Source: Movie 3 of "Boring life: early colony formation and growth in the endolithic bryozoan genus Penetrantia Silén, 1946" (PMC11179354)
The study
The authors keep live bryozoans that chemically bore into mollusc shells and document reproduction, settlement and colony growth in Penetrantia species from Guam, Japan and France. A colony lives inside the shell and consists of feeding zooids joined by a network of thin tubes called stolons.

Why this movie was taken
It documents growth of a mature colony of Penetrantia sp. from Roscoff, France, in a translucent fragment of a dead shell of the bivalve Anomia ephippium. The fragment was fixed in a Petri dish, kept in unfiltered seawater at 14-18 °C, fed microalgae daily and photographed daily through a stereomicroscope; growth was measured over four weeks. Single panel, colour, no stain or fluorescent marker. The exact interval between movie frames is not stated, and no clock or scale bar is visible in the frames seen. The shell surface and lighting may also change between photographs.

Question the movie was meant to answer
What, if anything, changes in the colony within the shell over the filming period, where, and how quickly?

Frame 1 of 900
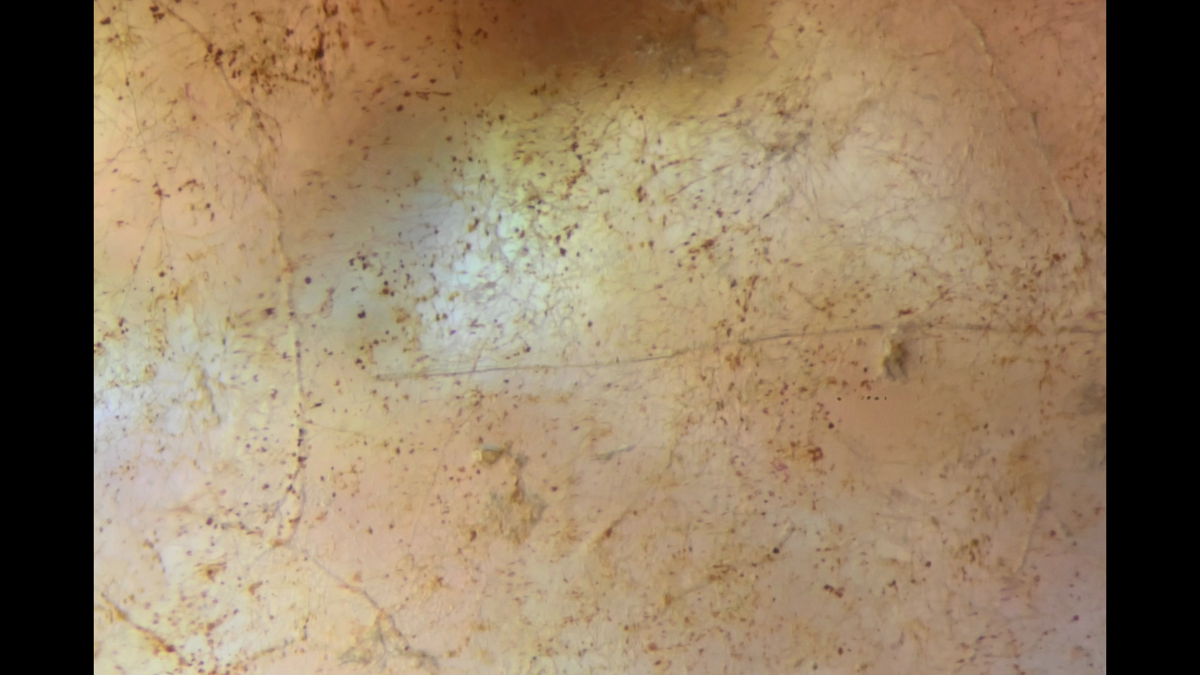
A Penetrantia colony lives inside its substrate: feeding zooids sit in cavities in the shell and open at its surface, where a ciliated lophophore captures microalgae. Stolons join the zooids and probably carry food-derived resources to growing regions. In stolonate bryozoans, colonies spread by extending stolon tips and budding new zooids along the stolons behind them. Here each advance also requires dissolving calcium carbonate, probably through local secretion at the tip, though the chemistry remains unsettled. Daily photographs test whether an established colony still extends, branches or buds, and whether boring is limited to tips.

At the start, the best candidate for a stolon is a slender, nearly straight thread that crosses much of the shell and ends freely before reaching a longer, irregular line. Its free end may be a growing tip, but a single frame cannot show growth, and it could instead be where the thread passes out of focus. The irregular line could be an older stolon or a shell crack or ridge. I cannot identify a zooid or extended lophophore with confidence. The abundant specks and fine branching filaments are probably other endoliths, such as algae or fungi, or surface growth, so the colony apparently shares this dead shell.

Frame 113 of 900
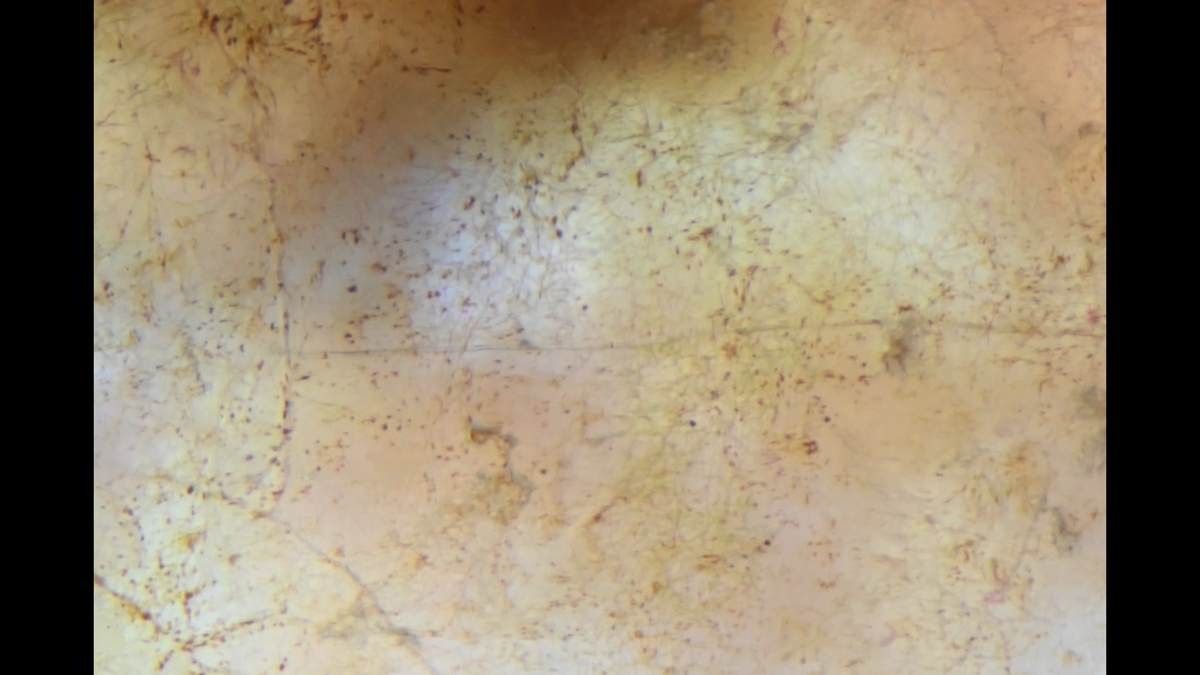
The colony is lengthening a stolon by growth at its tip and, behind it, is starting a zooid. The thread's free end was a growing front, not a place where it dropped out of focus. Measured against the irregular line, which serves as a landmark in the shell, the tip moves forward in each of five new photographs, closes the starting gap in about four, and is now past the line by roughly a quarter of that gap. The older part keeps its course, so new length is added at the end, where cells probably divide and push forward while dissolving the shell just ahead. The tip does not visibly turn or stall at the line, so the two may lie at different depths.

About three starting gaps behind the tip, a small triangular swelling forms on one side of the stolon. It is absent in the first two photographs and then stays, which suggests a bud or the base of a stalk; *Penetrantia* zooids are stalked and sit beside the stolon (PMC11024686). Near the far edge of the shell, a second body appears beside another thin thread and grows quickly, probably also a zooid. If photographs are daily, all this took about five days.

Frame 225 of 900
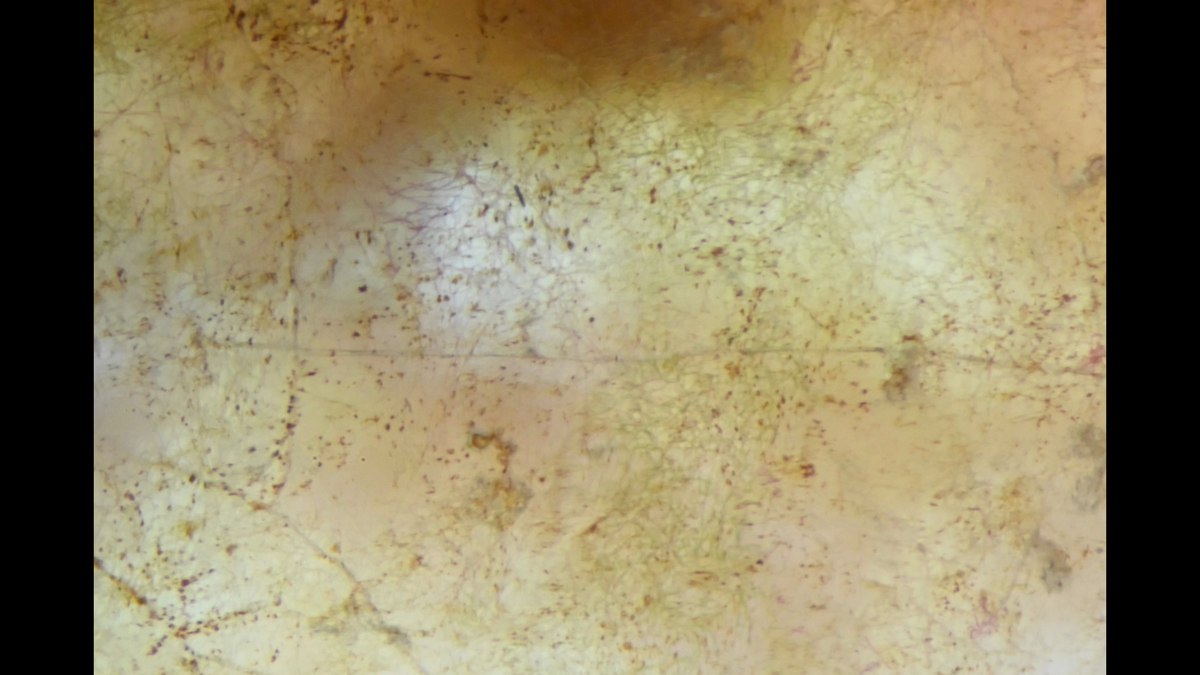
The stolon keeps boring at an unchanged pace and the colony keeps building zooids behind it. Over five new photographs the tip adds a little more than one starting gap of length, about a quarter of a gap each time, so it now lies well past the irregular line in shell that it had not reached before. It holds nearly the same course, without turning or branching at the crossing, and the irregular line itself does not visibly change. That makes fusion with an older stolon less likely; probably the stolon passes at another depth, or the line is only a crack or ridge. The newest stretch is fainter than the older thread, perhaps because it is thinner, deeper or less mature.

Behind the tip, the triangular swelling persists, and a small darker patch now develops in the shell just beyond it, away from the stolon. That order, a base on the stolon and then a body set off from it, fits a stalked zooid beginning to form. The body near the far edge enlarges until about the third photograph and then holds its size, as a zooid reaching full outline would. I see no side branch.

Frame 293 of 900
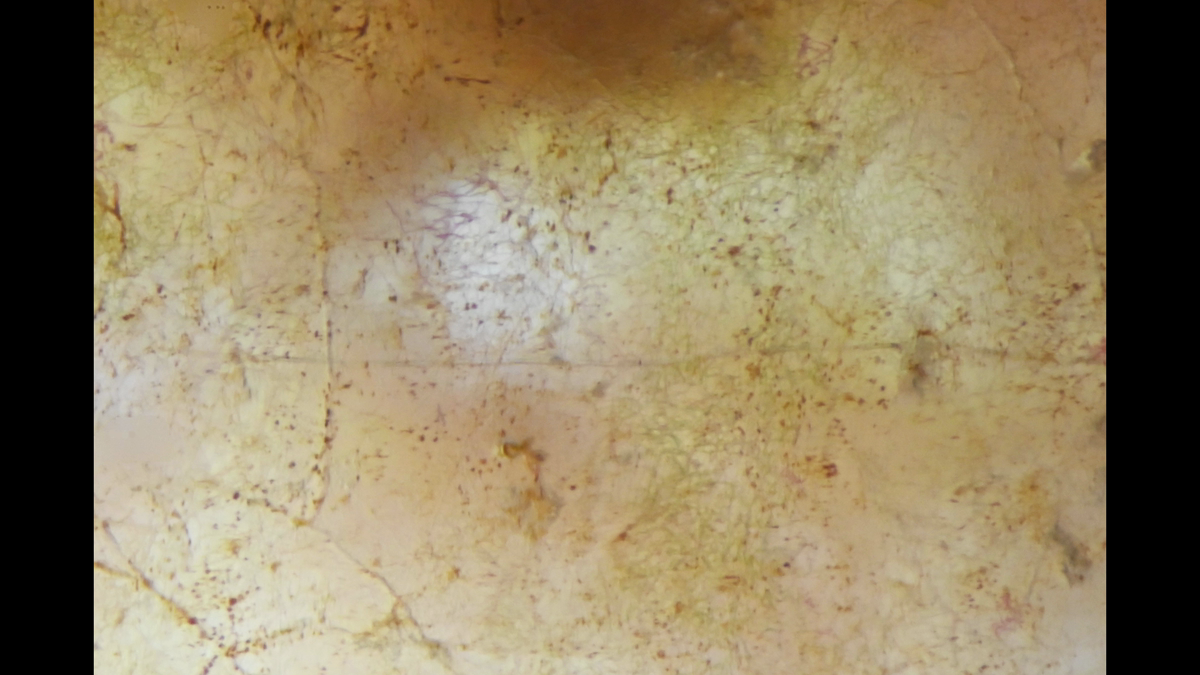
The stolon keeps boring in the same direction at its earlier pace. Measured from the irregular line, so that drift of the whole fragment does not count, the thread beyond the crossing is now roughly half as long again, ending about two starting gaps past the line. The last stretch is faint, but the shell it now occupies was clear of any thread before. The advance comes in three jumps, each a new photograph held for several frames, so the apparent pauses do not show the tip resting. With daily photographs, this is about three days of growth.

The older stolon keeps its course, consistent with extension only at the tip. Behind it, the triangular swelling and the faint body beyond it persist without a clear gain. Farther back, a larger two-pronged body beside the stolon, present from the start and probably an older zooid, loses one prong in a single photograph and shows a smooth patch there. This could be its opening, but the abrupt change leaves image retouching possible. The irregular line's paler, double-edged stretch comes with changed lighting, so it is not evidence of growth or fusion there.

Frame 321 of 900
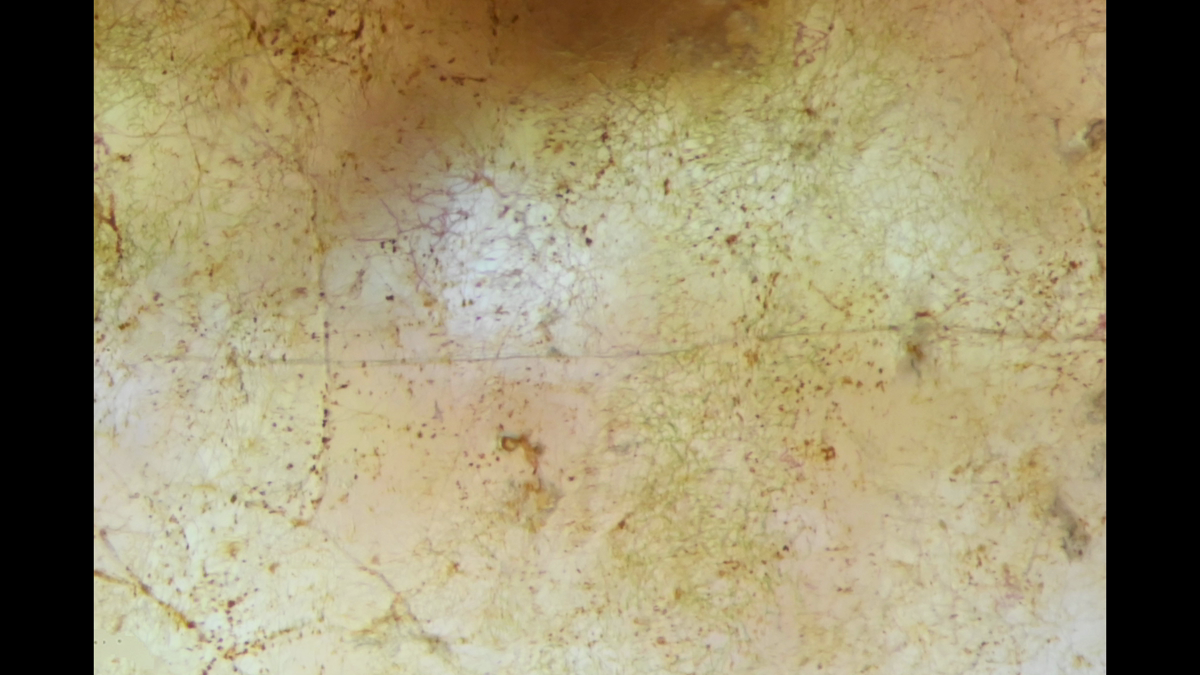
The stolon bores on in the same direction past the irregular line, by one step of roughly a third of the starting gap. The gain happens all at once, early in the interval, with no advance afterwards, which fits one new photograph and so about a day of growth. It continues the run of similar steps in earlier photographs, and the newly occupied shell stays dark, so better focus alone does not explain it. A brown fleck already lies just ahead, which makes the exact tip uncertain.

Behind the tip, the older stolon keeps its course through the shell apart from a small shift shared with its surroundings. The triangular swelling and the faint body beyond it stay in place, without a new branch. Pink-purple filaments beside the pale patch have been multiplying over several photographs, so other endoliths are growing there too, although this photograph's sharper focus exaggerates the difference within the interval.

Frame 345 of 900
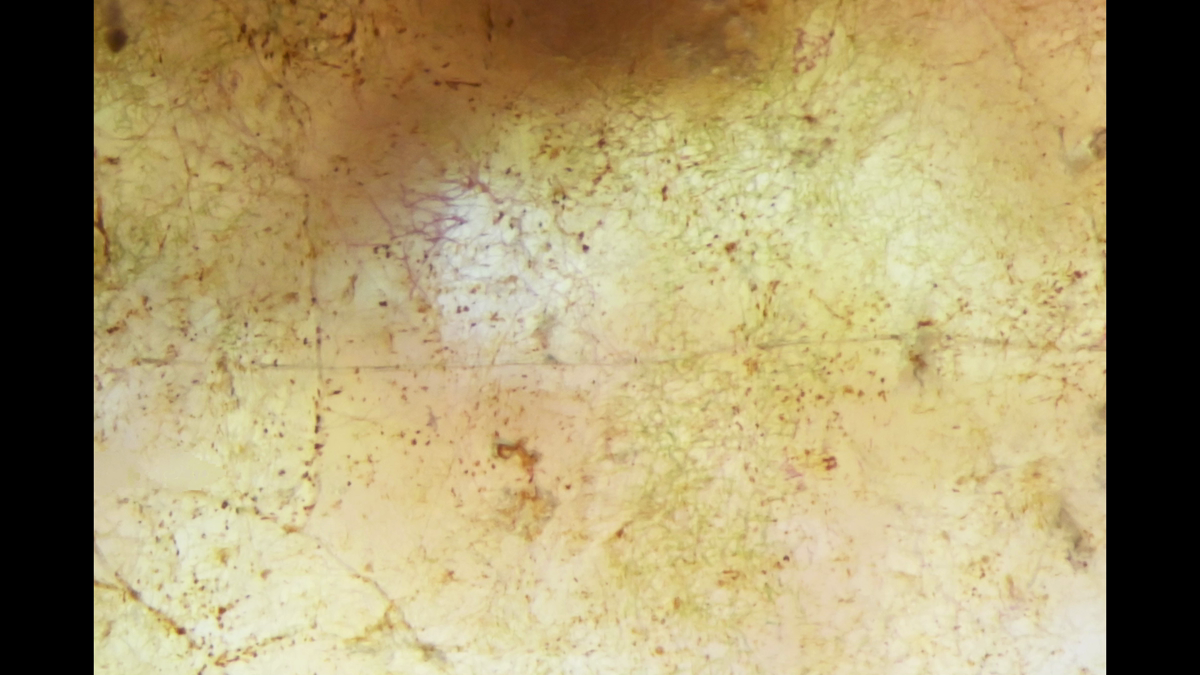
The stolon advances a little and the young body behind it enlarges. Over two new photographs a dark stretch fills the shell next to the brown fleck and then reaches slightly beyond it, ending about two and a half to three starting gaps past the irregular line. The fleck was there from early on and is probably another endolith, but the dark thread through it is new and holds its place in both photographs.

The irregular line briefly shows pale double edges, then loses them as the lighting warms. That reversal supports the earlier reading that its changing width is optical, not growth or fusion.

Behind the tip, the body set off from the triangular swelling becomes darker and broader while shell on either side of it changes little, as expected of a zooid excavating its chamber. The stolon shows no branch. Pink-purple filaments beside the pale patch continue to spread. A dark body appears abruptly in the far corner, well away from the stolon; it is probably surface material or a small visiting organism, since nothing visibly links it to the colony.

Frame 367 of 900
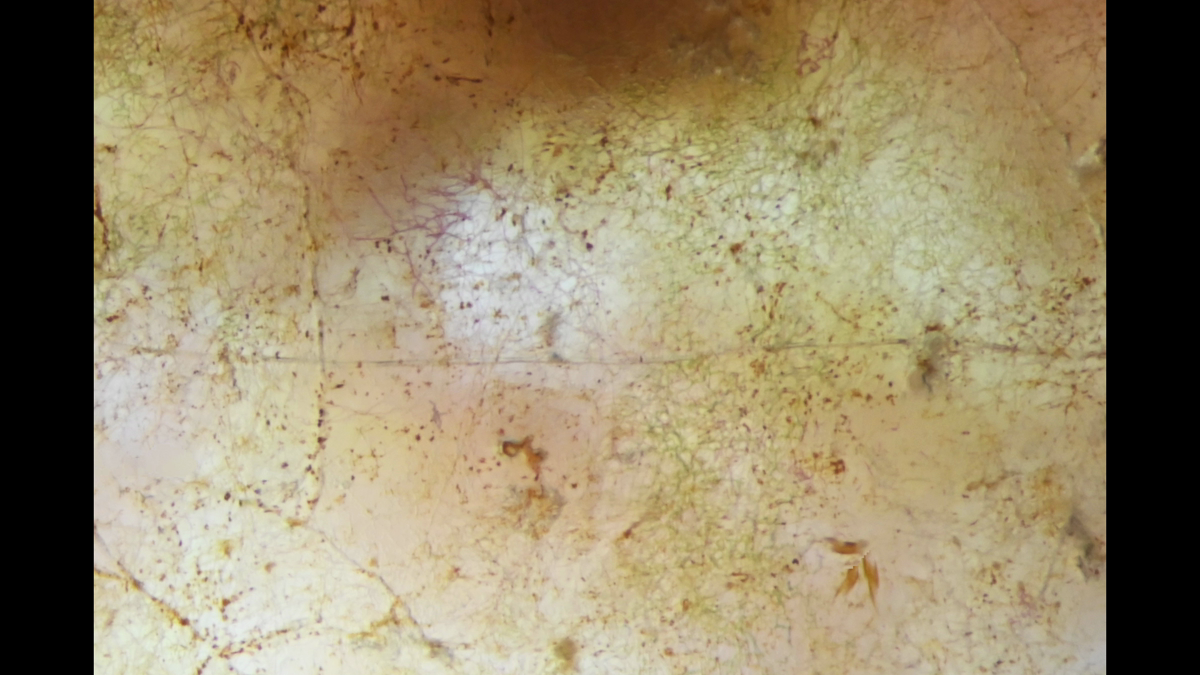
The stolon holds its course and probably takes one more small step, while the young body behind it grows. The colony looks identical for most of the interval, which is one held photograph. In the next, a faint grey thread continues beyond the dark stretch on the same heading, and the tip is now close to the edge of the view, so further growth will be hard to follow unless the fragment shifts.

Behind the tip, the body set off from the triangular swelling is visibly larger and darker than in the last photograph. This continues an increase over several photographs and fits a zooid developing on a stalk, although no orifice or lophophore shows. The older stolon has no new branch.

The surface community turns over faster than the colony: the dark body in the far corner is gone, supporting a loose particle or visitor, and an amber cluster of three tapering blades appears far from the stolon, probably settled algae or detritus. The irregular line regains pale edges as lighting changes, again not growth.

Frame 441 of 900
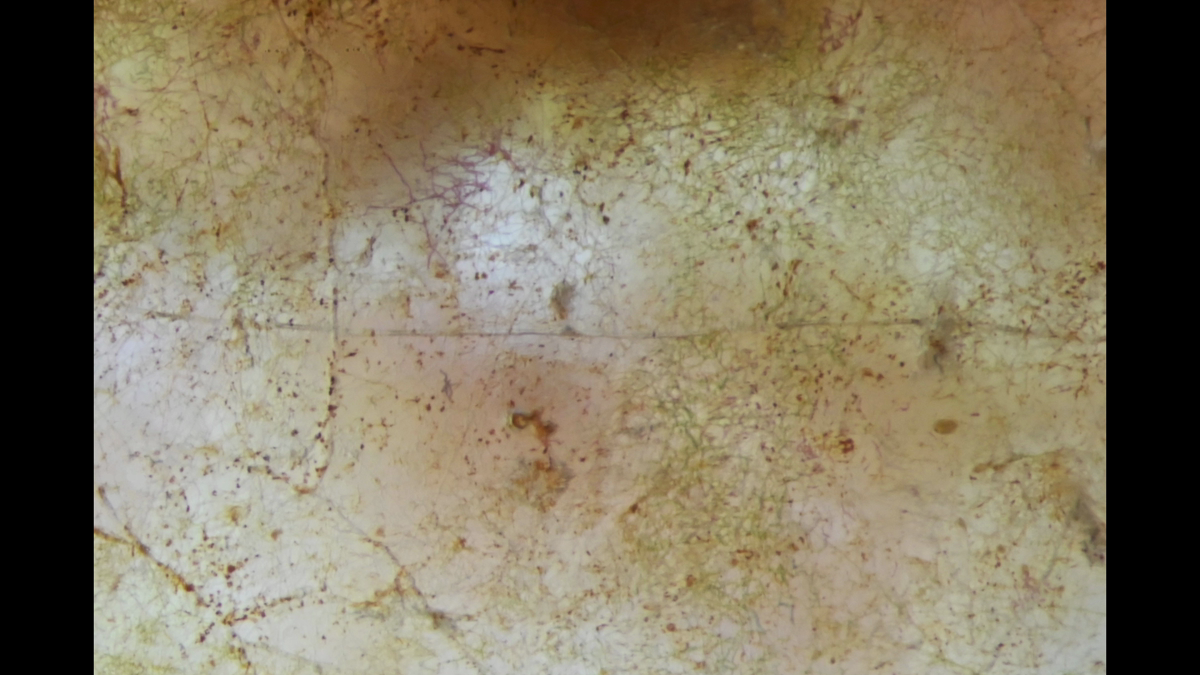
The young zooid-like body keeps enlarging behind the tip, while the stolon's front can no longer be followed. Over two new photographs, one of them held twice as long as usual, the fragment's shifts put the view's edge close to the last dark stretch. At its earlier pace the tip would lie outside the view, so the lack of a visible advance does not show that boring has slowed. The thread returns darker and more continuous in the latest photograph, which supports reading the earlier faint trace as stolon.

Behind the tip, the body set off from the triangular swelling is now a compact dark oval, clearly larger than before. It has grown by degrees through several photographs with different lighting and focus, and it stays fixed relative to the stolon, so settled debris is a poor explanation. A zooid forming on a stalk is the best reading; the swelling would be its attachment. No orifice or lophophore is visible yet.

The three amber blades vanish and a brown oval body appears elsewhere, both probably settled material unconnected to the colony.

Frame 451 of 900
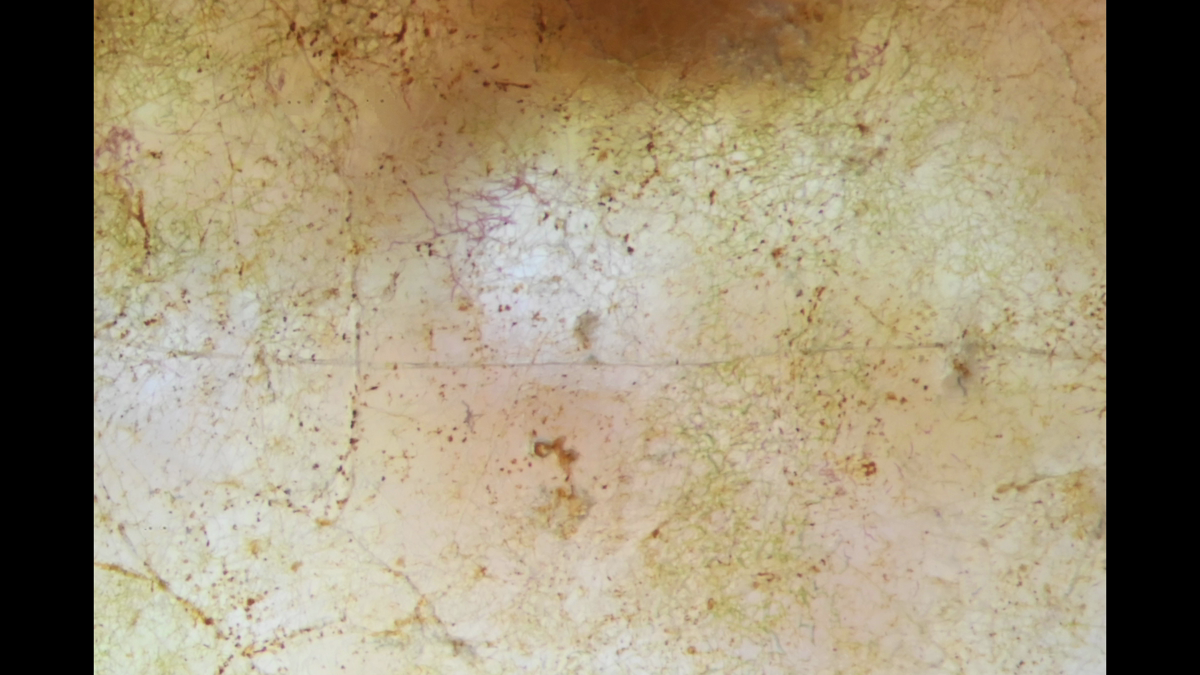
The stolon has probably bored on to the edge of the view. After correcting for a shift of the whole shell fragment, its last distinct dark stretch ends at the same distance from the irregular line, but a faint grey thread now continues beyond it, on nearly the same heading, through shell where none was seen several photographs earlier. It runs to the margin of the view, so the tip itself is not in sight and no rate can be taken from this photograph, which covers about a day.

Behind the tip, the stolon's course is unchanged and no branch appears. The young body near the pale patch and the larger one farther back keep their spacing and their places beside the thread through the shift, so both are fixed within the shell. The young body's growth levels off here. Both are probably zooids, though neither shows a clear orifice or lophophore. The brown oval body has vanished, which supports a loose particle or visitor.

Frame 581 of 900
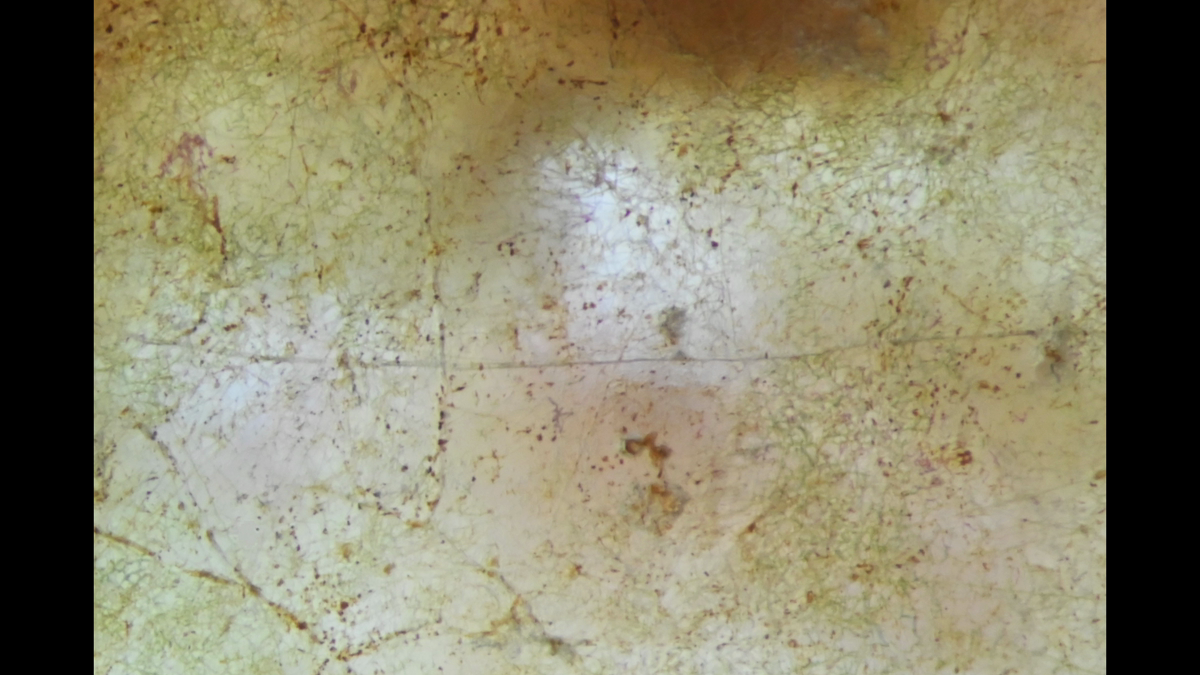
The stolon did keep boring on nearly its old heading while its front was out of view. The fragment's shifts over six new photographs bring the outer shell into sight, and the thread now runs continuously, with a slight bend, to about four starting gaps past the irregular line, roughly two-thirds farther than the last distinct dark stretch. That length agrees with the early pace having continued through the photographs in which the tip could not be seen. Once the outer shell is fully in view, from the third of these photographs, the visible end does not move further, where the thread meets denser filaments. The tip may have slowed, or its newest part may be hidden.

Behind the tip, the older stolon keeps its course without a clear branch. The young zooid-like body near the pale patch keeps about the same size, and it, the triangular swelling and the larger body farther back hold their places. None shows a clear orifice or lophophore.

A pigmented filament tuft beside the pale patch fades progressively while a similar tuft elsewhere persists. It could be an alga losing pigment or dying back, though local shading may contribute.

